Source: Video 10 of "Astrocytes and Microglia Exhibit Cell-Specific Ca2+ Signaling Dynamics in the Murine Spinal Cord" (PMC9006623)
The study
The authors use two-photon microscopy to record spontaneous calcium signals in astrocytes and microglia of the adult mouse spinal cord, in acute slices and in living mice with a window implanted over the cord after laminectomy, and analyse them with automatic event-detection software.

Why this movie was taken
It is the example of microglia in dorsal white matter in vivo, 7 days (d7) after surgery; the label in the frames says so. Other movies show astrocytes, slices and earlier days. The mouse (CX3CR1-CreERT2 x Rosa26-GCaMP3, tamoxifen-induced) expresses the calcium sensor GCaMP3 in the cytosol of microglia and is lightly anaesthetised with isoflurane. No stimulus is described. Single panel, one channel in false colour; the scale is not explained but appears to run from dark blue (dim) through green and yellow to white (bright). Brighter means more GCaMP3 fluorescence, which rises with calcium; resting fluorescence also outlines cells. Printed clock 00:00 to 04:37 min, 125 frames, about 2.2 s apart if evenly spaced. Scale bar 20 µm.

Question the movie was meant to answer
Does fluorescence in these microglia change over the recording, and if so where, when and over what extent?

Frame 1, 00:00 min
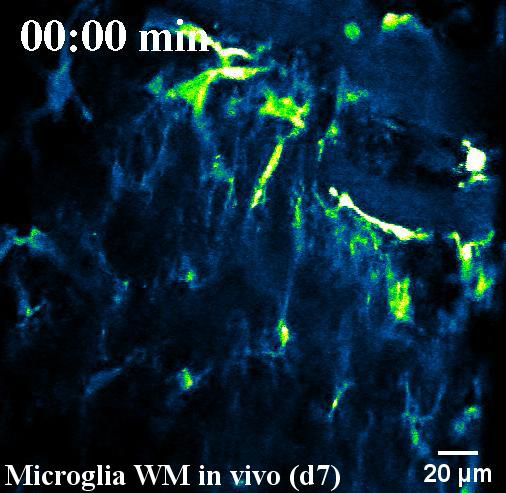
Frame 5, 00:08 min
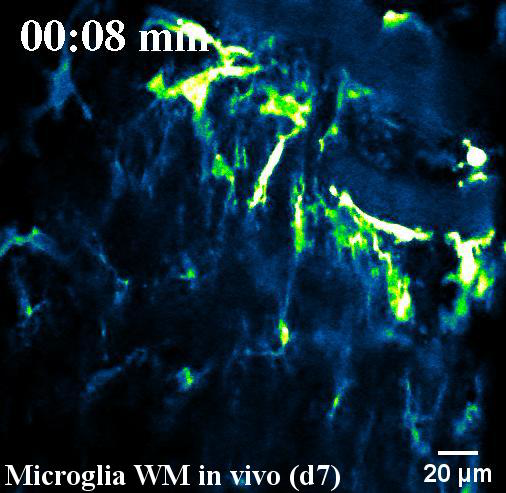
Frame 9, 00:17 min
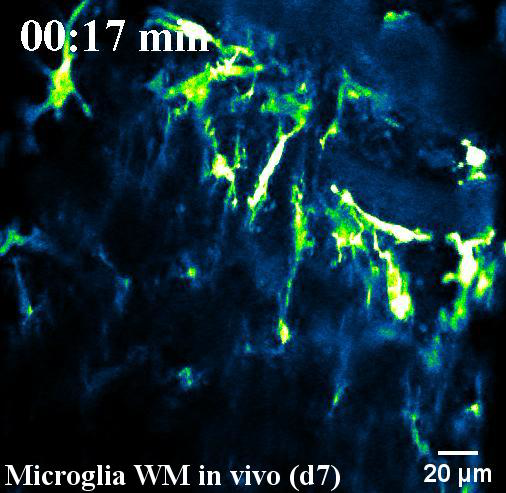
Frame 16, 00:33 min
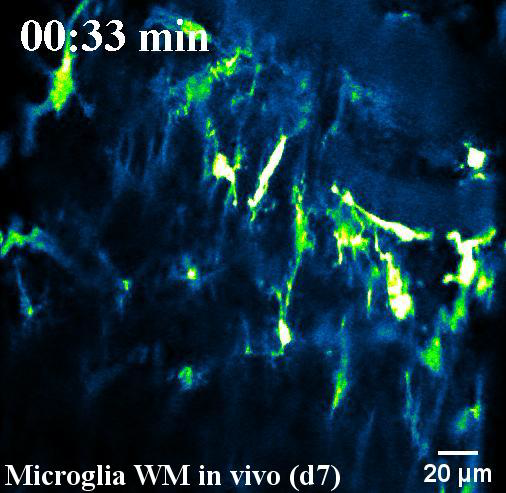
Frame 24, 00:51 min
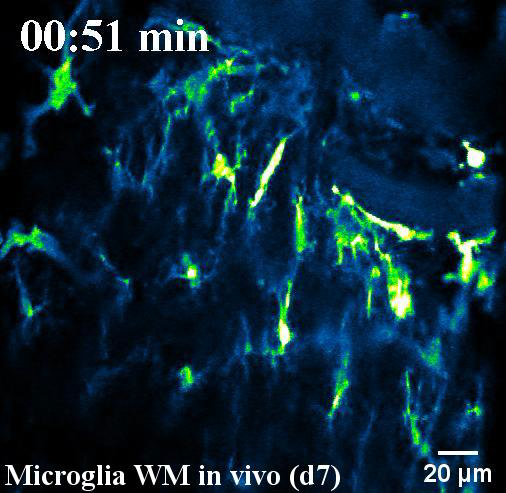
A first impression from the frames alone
Slow, ordered calcium rise crossing many spinal white-matter microglia with no stimulus. Frames: cells brighten one after another from 00:00 to about 00:40, later with distance from the vessel side (my earlier estimate was about 3 to 4 µm/s), and the first to rise are the first to fade. Outlines mostly persist and the vessel-region background stays constant. Knowledge: resting microglial calcium signals are usually sparse and uncoordinated, and spreading depolarisation typically travels about ten times faster. Inference: a slowly spreading cue such as ATP, or a cell-to-cell relay, one week after laminectomy. Cells of the early group were already bright or rising in the first frame, so the true origin may precede the recording or lie out of plane. The start of laser scanning could itself be the trigger. It happened once.

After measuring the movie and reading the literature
Ordered calcium rise across spinal cord microglia
In one recording from a living mouse a week after spinal surgery, calcium signals in many immune cells of the cord rose one after another over about 40 seconds, roughly in order of position, but the start was missed, only seven of 22 measured spots show a clear baseline first, and focus shifts cloud the picture.

What is missing comes first. This file has no inert second colour, no baseline before scanning and no drug or ATP sensor, and there is no second d7 microglia recording. Cause and mechanism are therefore untested.

What is seen is an ordered brightening of microglia in the first 40 seconds. Half of the structured blocks (52% of 611) rise at least 1.5-fold, against 3-21% later in the movie. Of 22 hand-drawn regions, 9 on the vessel side are bright or rising at once. Seven show a baseline and then rise at 10 to 37 s, and 5 on the left creep up slowly; one barely rises. Onset follows position in the 17 regions that passed the amplitude cut: R2 0.57, 4.5 um/s (3.2-6.5), p=0.004. The earliest cells were already up and did not pass that cut.

The order is imperfect. Some far-left and lower-right patches rise at about 12-13 s, and one patch close to the first cells waits until 49 s. Blocks within a cell are not independent, and moderate R2 values also occur in quieter stretches of this and the d2 movie. "First to rise, first to fade" rests on 7 regions and p=0.07.

Focus is the main danger. At frames 30-33 the imaged plane jumps: 26% of blocks brighten and 21% dim within two frames, and cell-free structure steps. Slower structural change runs through frames 3-13, and background is not constant. I still favour a real calcium rise, because four regions rise after that change settles and the star-shaped cell nearly triples with its structure kept. Slow tilted drift is not excluded.

Scan start is not a general trigger: 0 of 4 other movies begin this way. The onset was missed, no point source could be placed, and linear and quadratic spread are not separated. ATP remains a guess from a cultured-microglia wave at 10 um/s.

The paper text and the figures I opened do not report this event. Figure 4F uses this recording but plots other regions, and its 01:09 frame falls inside the focus jump. Supplementary Figures 1, 2 and 4 and Figures 1-3 were not opened.

Microglial waves are known: Pozner 2015 in LPS-primed cortex with injury or bicuculline, often with brain motion, and Umpierre 2020 after kainate seizures. What remains new is the place, the lack of a deliberate stimulus and a speed estimate, from a single event.

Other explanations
1. Focus movement produces much of it (about 20%). For: definite jump at frames 30-33; background structure changes over frames 3-13; the triangular cell after the jump resembles its opening form. Against: 4 of the 7 baseline regions rise after 18 s, when background structure has settled; cells rise 2-3x within similar outlines. A slow tilted drift cannot be excluded without an inert colour.

2. Scan start or laser as the trigger (about 15%; compatible with a real rise). For: it begins at frame 1, laser power for this movie is unknown (8-60 mW range). Against: 0 of 4 other movies start this way; earliest cells already bright in frame 1.

3. Independent transients that look ordered (about 10%). For: planar R2 of 0.39 occurs in a d2 window with only 7% of blocks active, and 0.30-0.33 in later windows of this movie, so moderate R2 alone is weak evidence. Against: R2 0.58 with 52% of blocks active; p=0.004 over 17 regions.

4. Spreading depolarisation or an astrocyte-led wave: untested. Speed is low for spreading depolarisation (established knowledge). The paper says its astrocytes show waves beyond single cells.

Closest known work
Nearest, PMC4424843 (Pozner 2015; passages opened): synchronized microglial calcium waves in vivo crossing the whole field after laser injury in LPS-primed mice (3 of 23 sessions) and with bicuculline (9 of 19), often with brain motion; never in untreated preparations. Same: field-wide microglial rise, with motion. Different: cortex, inflammation plus stimulus; no speed found in the passages read.

PMC7402678 (Umpierre 2020; passages opened): spreading microglial waves after kainate status epilepticus, about 10% of sessions. Different: awake cortex after seizures.

PMC5553643 (passages opened): nucleotide-mediated BV-2 wave, 10.4 um/s. Different: culture, mechanical poke.

PMC6386999 (passages opened): infrequent spontaneous transients in cortical microglia.

PMC12772526 (title and opening only): not opened.

What is left as new: spinal white matter, no deliberate stimulus, one week after laminectomy, and an estimated speed, from one event. Searches found no spinal case.

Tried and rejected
Lateral drift as cause: about 1 px. Repeated or spliced frames: none. Global brightness as sole cause: cell-free background changes are small during most of the sweep, though it bumps at frames 15-17. Diffusion against relay: not decided. Point source: the radial fit ran to the edge of the search grid. Decay beyond about 65 s: abandoned because of the focus jump. Vessel background as a constant control: rejected, it varies. Claim of recruitment more than 100 um away: dropped, since late regions lie nearer than that to some early ones.

